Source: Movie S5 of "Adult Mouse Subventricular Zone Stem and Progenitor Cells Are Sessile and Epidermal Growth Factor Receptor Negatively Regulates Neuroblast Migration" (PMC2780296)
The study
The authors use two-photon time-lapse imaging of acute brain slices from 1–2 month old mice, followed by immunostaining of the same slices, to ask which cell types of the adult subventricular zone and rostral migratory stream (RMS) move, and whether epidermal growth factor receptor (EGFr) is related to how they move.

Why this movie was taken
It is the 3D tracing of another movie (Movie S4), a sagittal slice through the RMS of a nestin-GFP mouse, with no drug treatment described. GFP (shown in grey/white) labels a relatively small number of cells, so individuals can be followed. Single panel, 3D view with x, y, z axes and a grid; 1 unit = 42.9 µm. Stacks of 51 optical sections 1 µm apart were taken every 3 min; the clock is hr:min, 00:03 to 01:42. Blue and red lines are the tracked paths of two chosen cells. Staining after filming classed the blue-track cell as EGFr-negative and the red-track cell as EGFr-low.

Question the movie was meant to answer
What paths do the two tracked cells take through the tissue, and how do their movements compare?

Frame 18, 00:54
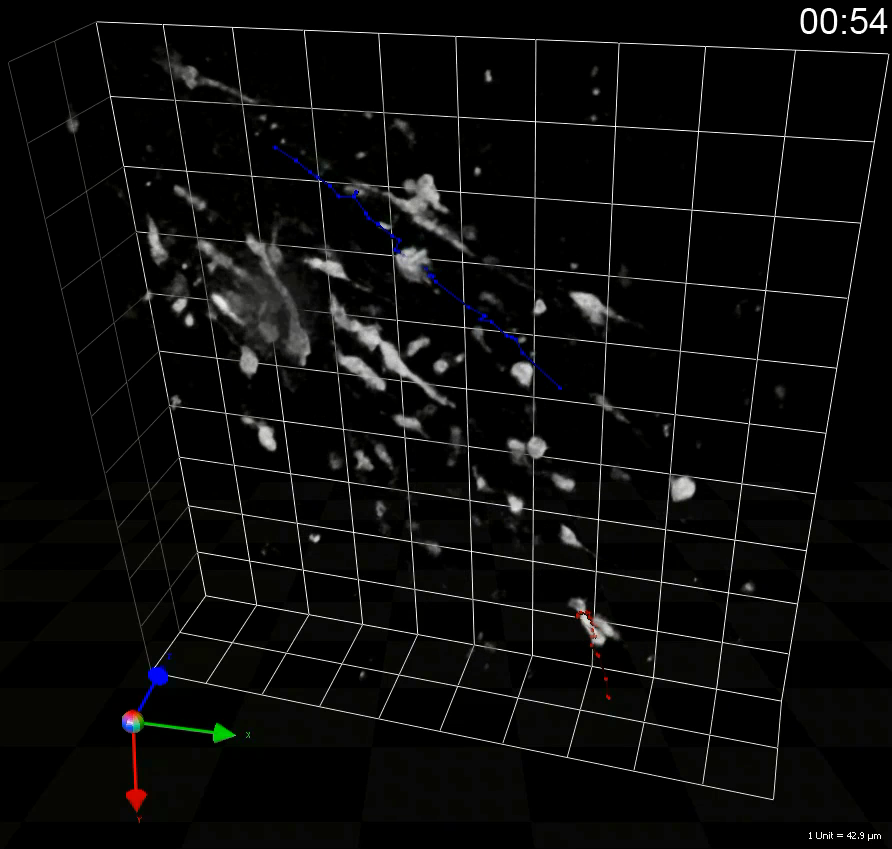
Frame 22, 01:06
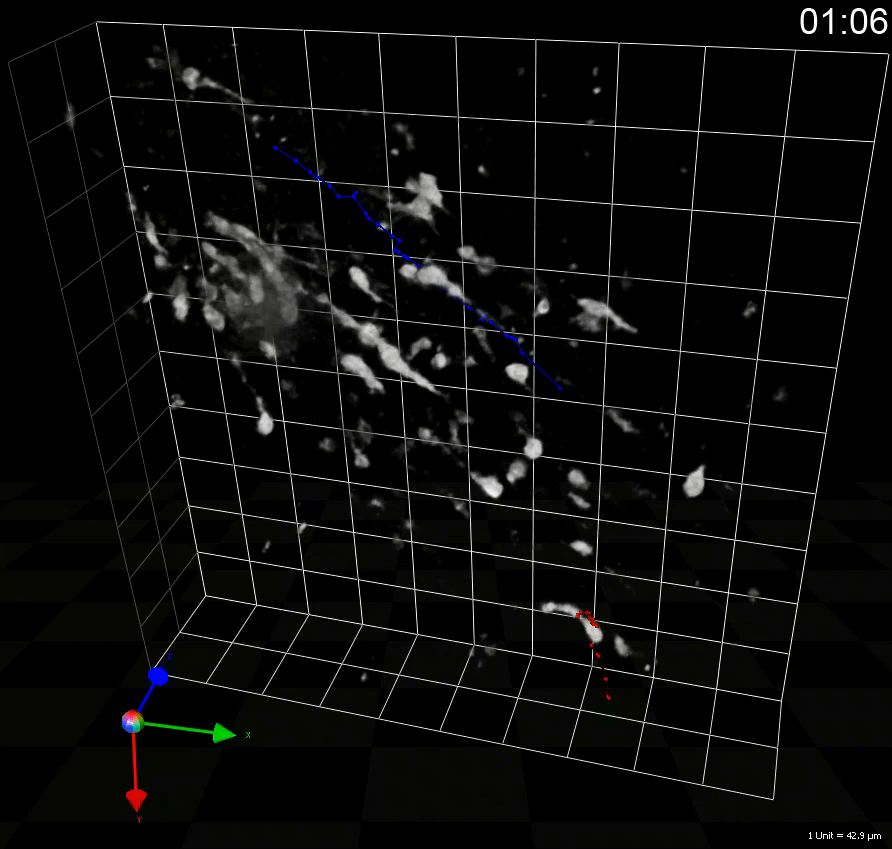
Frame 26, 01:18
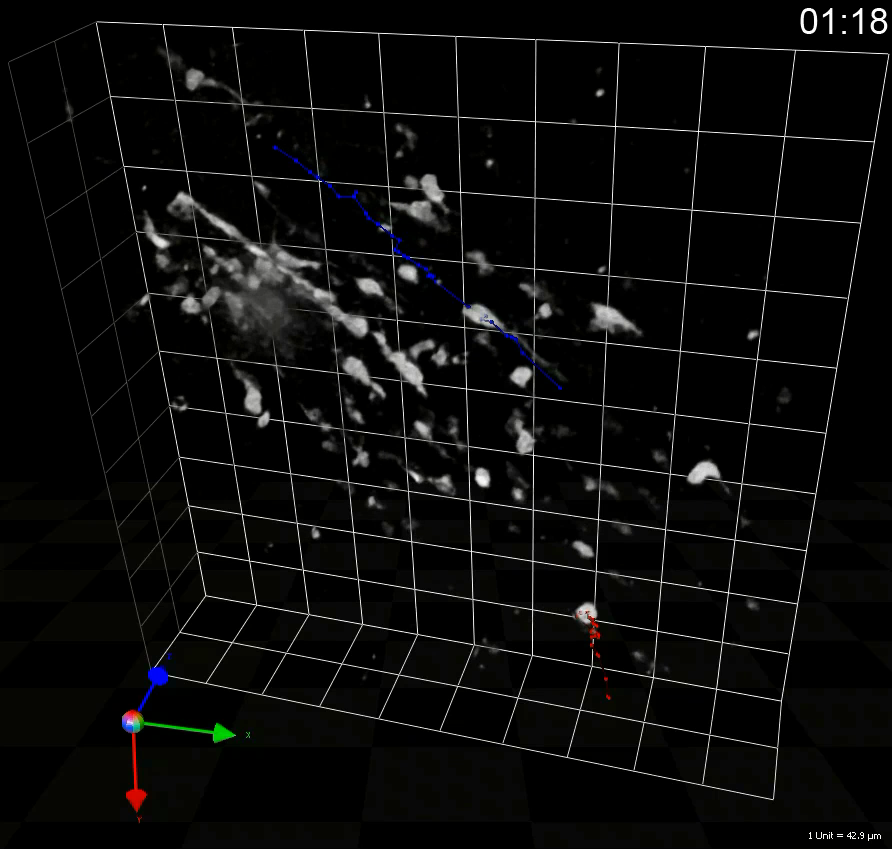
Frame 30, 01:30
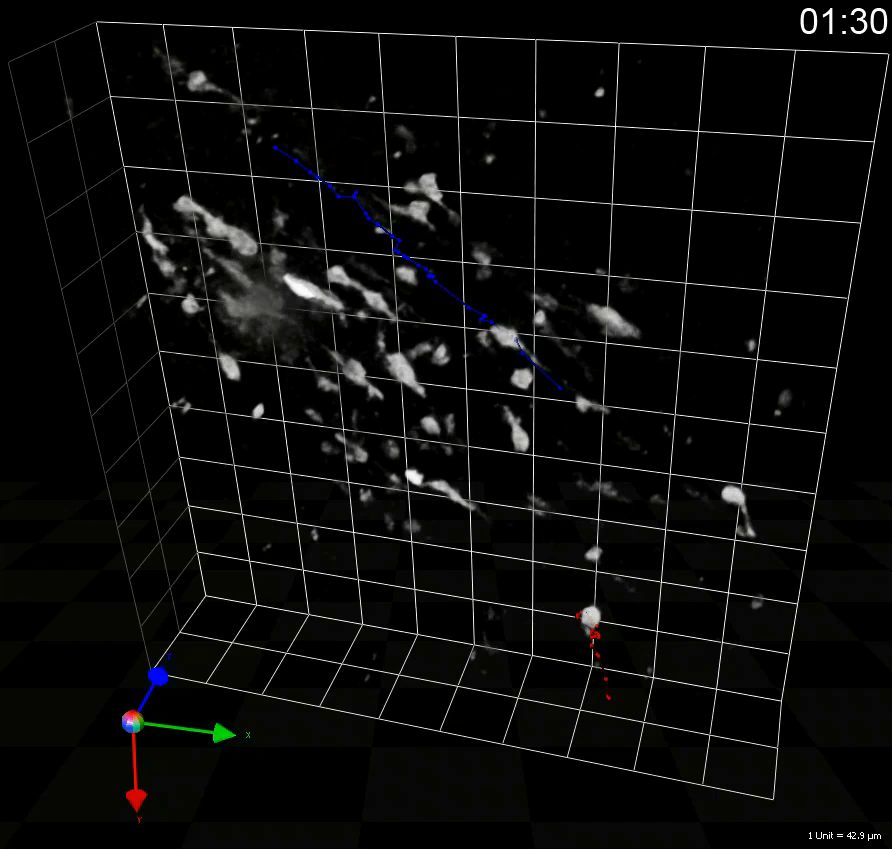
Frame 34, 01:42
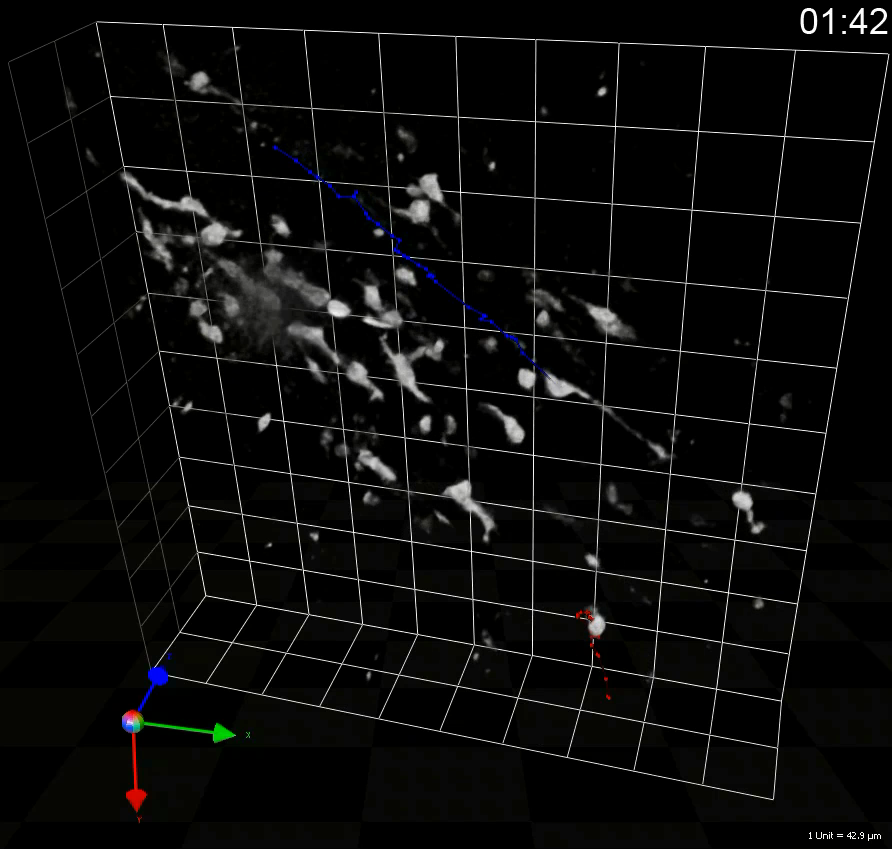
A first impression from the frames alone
A small bright body is left where the rear of an upstream-moving cell had been. Seen: at 01:12 the club-shaped cell is one soma with a long process toward the mass. At 01:15 the soma has moved up and a small, bright, compact lobe touches its rear. By 01:21 the lobe is separate, and it stays almost still to 01:42 while the cell advances. Inference: the cell may have shed a trailing fragment during a forceful soma jump. Alternatives are a very unequal division, a dying neighbour, or a small unrelated cell uncovered as the soma moved off. The notes do not mention it.

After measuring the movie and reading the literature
A passing cell uncovers an older bright speck
A small bright body that seems to be left behind by a migrating brain cell was already there, separate from the cell, well before; in the tilted 3D view the cell hid it until it moved on.

No original optical sections are available, so this rests on two projections of one recording. It concerns one event and does not test whether neuroblasts ever shed fragments.

The first reader saw a club-shaped cell moving up towards the diffuse mass, and a small lobe that appeared at its rear at 01:15, was separate by 01:21 and stayed behind. As a description of Movie S5 this is accurate.

The inference that the cell shed the lobe does not survive a second viewpoint. Movie S5 is a tilted 3D rendering of Movie S4, with the same 34 time points. In Movie S4 a small saturated body of steady size (23-39 px) is followed in 34 of 34 frames. One 7.2 px step at frames 4-5 makes its identity less secure in the first four frames; after that no step exceeds 4.2 px. The club cell approaches from the right from about frame 17, passes beside the body and leaves. In 18 of 18 frames tested, the body is a separate object at all five thresholds. Just before the supposed shedding, at frames 22-24, the gap is 6.4-7.8 px, or 3.0-5.7 px at the most lenient threshold; afterwards it is about 12 px. The body's area does not jump.

Not everything is clean. Between body and soma the signal at frames 21-23 is 11-16 grey levels, above a background of 0-1, so a thin strand or blur is possible. The body also moves about 20 px upward over an hour in Movie S4, beyond the measured drift, so "almost still" is true only late in the film.

Movie S5 agrees with the second view. A separate body of the same size stands near the same place at frames 9-14 (120-144 px, against 111-156 px late), and the late tracks co-vary (r 0.90 and 0.84). A fixed-depth mapping fitted on frames 26-34 puts the body within the soma outline at 4 of 4 frames from 21 to 24, but misses it at several earlier frames. It is supporting evidence only.

Seen: the body is older than the event and separate from the cell. Inferred: line-of-sight occlusion made it seem to emerge. Untested: what it is. Satellite spots around it early in Movie S4 fit debris, but a small cell or a cut process would also fit.

The source passages read do not mention it; Fig. 5 stills show an unlabelled spot near its position. Searches gave no relevant match. Uncovering of an unrelated body was one of the first reader's own alternatives. The finding is a rendering artefact of little interest.

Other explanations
(1) Trailing fragment shed at 01:12-01:18: contradicted; the body is separate in S4 long before and has no area jump. Under 1%. (2) Very unequal division: contradicted by the same data. Under 1%. Identity of the pre-existing body, compatible with occlusion: (3) debris or a dying cell; small irregular satellite spots around it in S4 frames 1-10 fit this, but no death marker or nuclear stain was found for it. About 60%, a judgement. (4) A small unrelated live cell, or a cut or out-of-volume process; its slow drift and change of shape would fit. About 35%. (5) A thin strand or contact between body and cell at frames 21-23: faint signal of 11-16 grey levels lies between them, which could be blur, specks or a thin process; the body predates the cell's arrival either way.

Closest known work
Opened: PMC2780296 (source; passages). Same recording; it reports saltatory and exploratory movement and does not mention the body in the passages read. Not opened, search openings only: PMC9910579 (microglia associating with neuroblasts in the developing RMS), a context lead for debris; PMC11790904 (membrane tension and somal translocation), related to soma jumps and not to shedding. No search result shown described shed trailing fragments of migrating neuroblasts. Nothing is left as new, because no shedding occurs here.

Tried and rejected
Shedding and unequal division: tested by tracking the body back through Movie S4, by gap at five thresholds, and by a line profile between body and soma; rejected. Slice drift: cumulative whole-frame shift up to about 5 px in x and under 1 px in y, too small and slow to create the separation, though it also does not explain the body's own slow movement. Repeat in independent recordings: not run, since the event fails in its own data. Sizes in µm are not quoted, because the burned-in scale bar (about 51 px for 50 µm) and the stated frame width (284 µm over 412 px) disagree.

